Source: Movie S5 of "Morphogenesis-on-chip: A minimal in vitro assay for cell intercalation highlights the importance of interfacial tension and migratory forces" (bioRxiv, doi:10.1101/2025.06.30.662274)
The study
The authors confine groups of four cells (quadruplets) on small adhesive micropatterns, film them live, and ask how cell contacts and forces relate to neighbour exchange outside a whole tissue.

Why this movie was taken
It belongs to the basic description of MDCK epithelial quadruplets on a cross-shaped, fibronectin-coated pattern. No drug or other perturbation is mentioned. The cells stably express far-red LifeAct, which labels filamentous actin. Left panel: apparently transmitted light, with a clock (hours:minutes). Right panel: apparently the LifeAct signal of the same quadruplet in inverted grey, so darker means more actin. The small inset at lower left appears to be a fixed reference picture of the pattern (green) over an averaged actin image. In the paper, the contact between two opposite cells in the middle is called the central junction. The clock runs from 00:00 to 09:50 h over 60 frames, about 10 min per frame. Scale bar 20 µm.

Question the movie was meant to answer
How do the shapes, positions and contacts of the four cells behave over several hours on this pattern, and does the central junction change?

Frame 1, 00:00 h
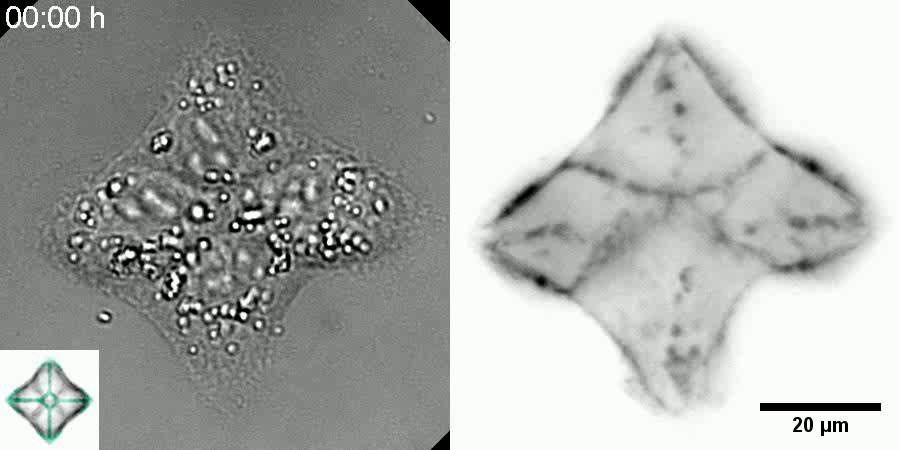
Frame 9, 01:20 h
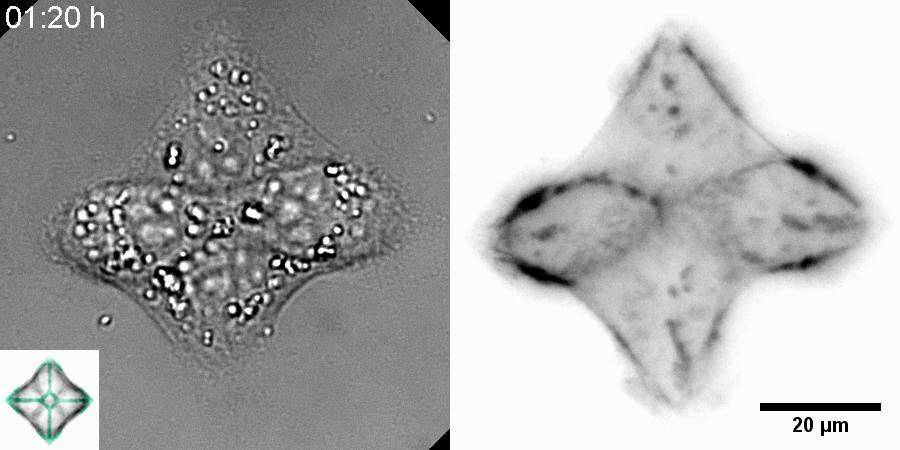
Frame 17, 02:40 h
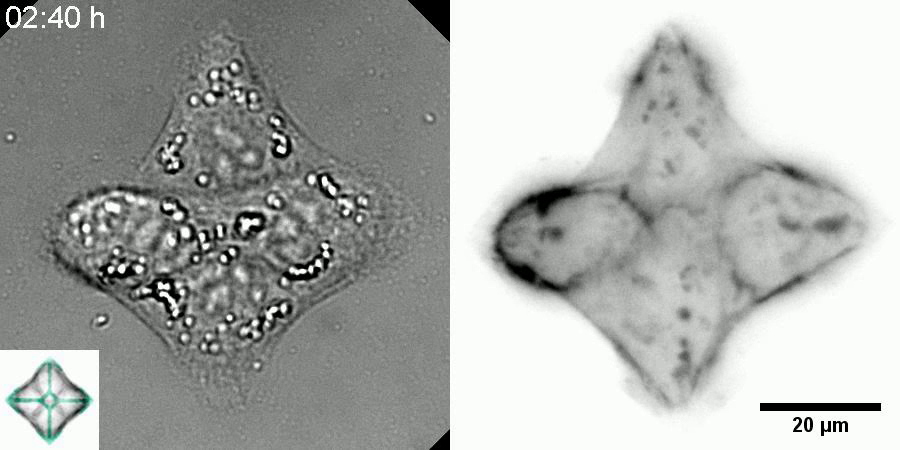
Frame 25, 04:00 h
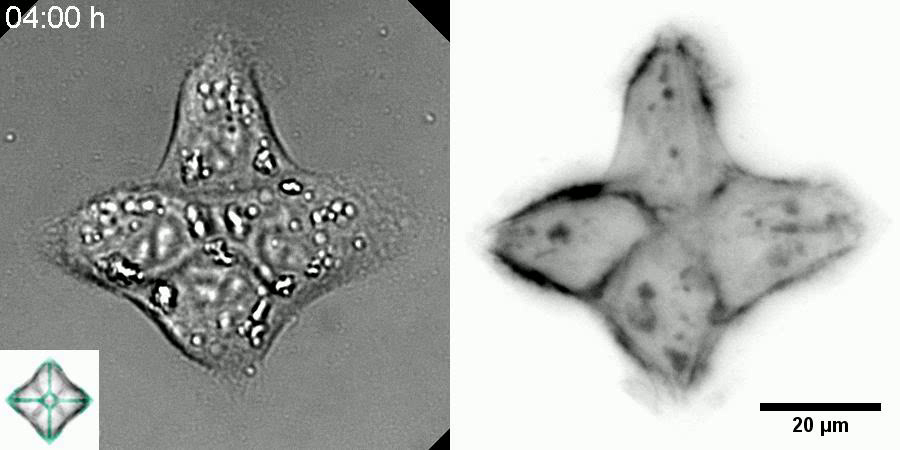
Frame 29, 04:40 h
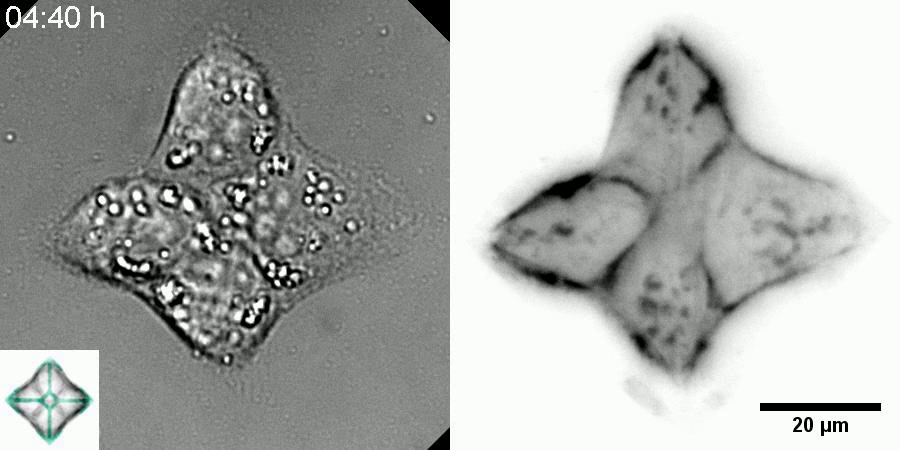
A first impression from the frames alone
A crescent-shaped actin structure stays in one place for about 5 h and is gone when the exchange happens. Frames: a C-shaped LifeAct structure a few µm wide appears in the lower cell in nearly every close-up from 00:00 to 05:00. It keeps almost the same position in the field while the cell rounds, its tip draws in and its inner end rises and falls. By 05:20, at the four-way vertex, it can no longer be recognised, and the lower cell's inner end then withdraws. Inference: it behaves as if anchored to the substrate, so it may be a long-lived adhesion or a podosome- or rosette-like structure that holds the inner half of the lower cell under the centre. Losing it could remove a barrier to the T1, or could simply follow from the cell shifting outward. The notes treat all spots alike and do not mention it.

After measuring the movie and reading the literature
Fixed crescent marks a spot beneath cells
In one four-cell group, a small C-shaped mark in the actin channel is still there at the cell exchange and later shows up at the same spot under a neighbouring cell, so it probably marks a fixed feature of the patterned surface, not a cell anchor whose loss lets the cells swap.

The first reader saw a C-shaped actin structure in the lower cell that stays put for five hours and is gone at the neighbour exchange, and suggested that losing this anchor might free the cell. The structure is there and does stay put. It is not gone at the exchange.

Two limits come first. This is one structure in one quadruplet, and none of the four other movies opened contains LifeAct. There is no pattern image of this quadruplet, no adhesion marker and no moment when the site lies bare, so what the spot is made of cannot be tested.

For five hours an arc with a dot below stays within one pixel in 29 of 30 frames, and in 28 of 30 it is the best match in the whole field. The two cleaner background regions show no matching drift.

The authors' trace puts the lasting exchange between frames 31 and 32. The crescent is visible in both, at over 80% of its early strength after background fitting. Plain template matching fails there because the boundary lies alongside, so this point rests on the fit and the pictures. It is also intact at the brief swap and return at 50-60 minutes, making 3 of 3 marked events with the crescent present.

The lower/right boundary then slides over the spot and hides it. When it has passed, the same arc and dot can be seen inside the right cell in 9 of 9 frames, 48-56. In single frames it is the best match in the field in 5 of these 9; in the other four an actin mass in the upper cell scores higher. In the median image of frames 51-56 it is clearly the best (0.89 against 0.77), and the reverse search agrees. An adhesion owned by the lower cell would not be expected to return in its neighbour.

The simplest reading is a fixed feature of the surface. Clumps on printed crosses in Movie S4 make that plausible; transmitted light shows nothing at the site. Whether cells gather actin on it or the feature itself fluoresces is open: the arc and dot vary no more than quiet cytoplasm, and their ratio is the same under both cells (0.82-0.87), which fits fluorescence at least as well. A footprint inherited by the right cell remains possible but unlikely.

The preprint shows the crescent unmarked in Fig 1C, and the passages and figures read do not discuss it. Stable actin at fixed surface features is known. The movie gives no support for this spot as a barrier to the exchange; stationary spots should be checked against the pattern channel first.

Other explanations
1. Direct fluorescence of debris or labelled protein, no actin (about 40%, inside the substrate family). For: arc and dot contrasts vary no more (SD 0.98 and 1.44 grey levels, f1-14) than quiet patches of the same cell (1.15-4.78), and arc/dot ratio is steady across both cells: 0.82, 0.85, 0.87; contrast to its right is about 36 grey levels under both cells. This went against my first view that changes of shape favour actin; those changes, seen by eye only, are not backed by the measurement. Against: amplitude falls to about 0.65 late, though bleaching or an overlapping junction could do that.
2. Long-lived adhesion or podosome-like structure of the lower cell lost before the exchange (first reader): about 5%. Against: present at 3 of 3 events and again under the right cell.
3. Footprint of the lower cell reused by the right cell: about 6%. For: faint material lies outside the withdrawn lower tip, possibly the pattern barb. No direct test.
4. Coincidence, two unrelated adhesions at a favoured pattern position: about 7%. Against: best whole-field match within 2 px.
5. Apical or nuclear: under 2%; immobile while cells reshape.
6. Drift or repeated frames: excluded at the precision in a check.

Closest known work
Nearest opened: PMC10567576, curved adhesions with local F-actin at fixed nanopillars, 24 of 28 persisting over 80 min. Same: a stable actin-linked structure fixed to a substrate feature. Differs: engineered pillars and known markers; the passages read show no recurrence under a second cell. Left as new here: only that one unidentified spot recurs after a boundary passes, n = 1.
PMC6154019 (opened): actin clusters co-localise with ligand dots in T cells; engineered, immune receptor.
PMC6148028, PMC5511353 (search abstracts only): long-lived clathrin plaques.
PMC8257581 (search abstract only): long-lived spatial memory left by cells on the substrate; bears on the footprint rival.
Search 25 found no quadruplet-pattern paper with such spots.

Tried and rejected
Loss before the exchange: rejected by timing. Static object in transmitted light: none in median images. Shape change as evidence for actin over debris: dropped, variation no larger than in quiet patches and arc/dot ratio steady. Boundary pinning by the spot: the boundary trace is confounded by the spot's own signal; no claim. Crescent position on the pattern: by-eye overlay only. Same-position correlation as proof: not discriminating. Late amplitude null: marginal.

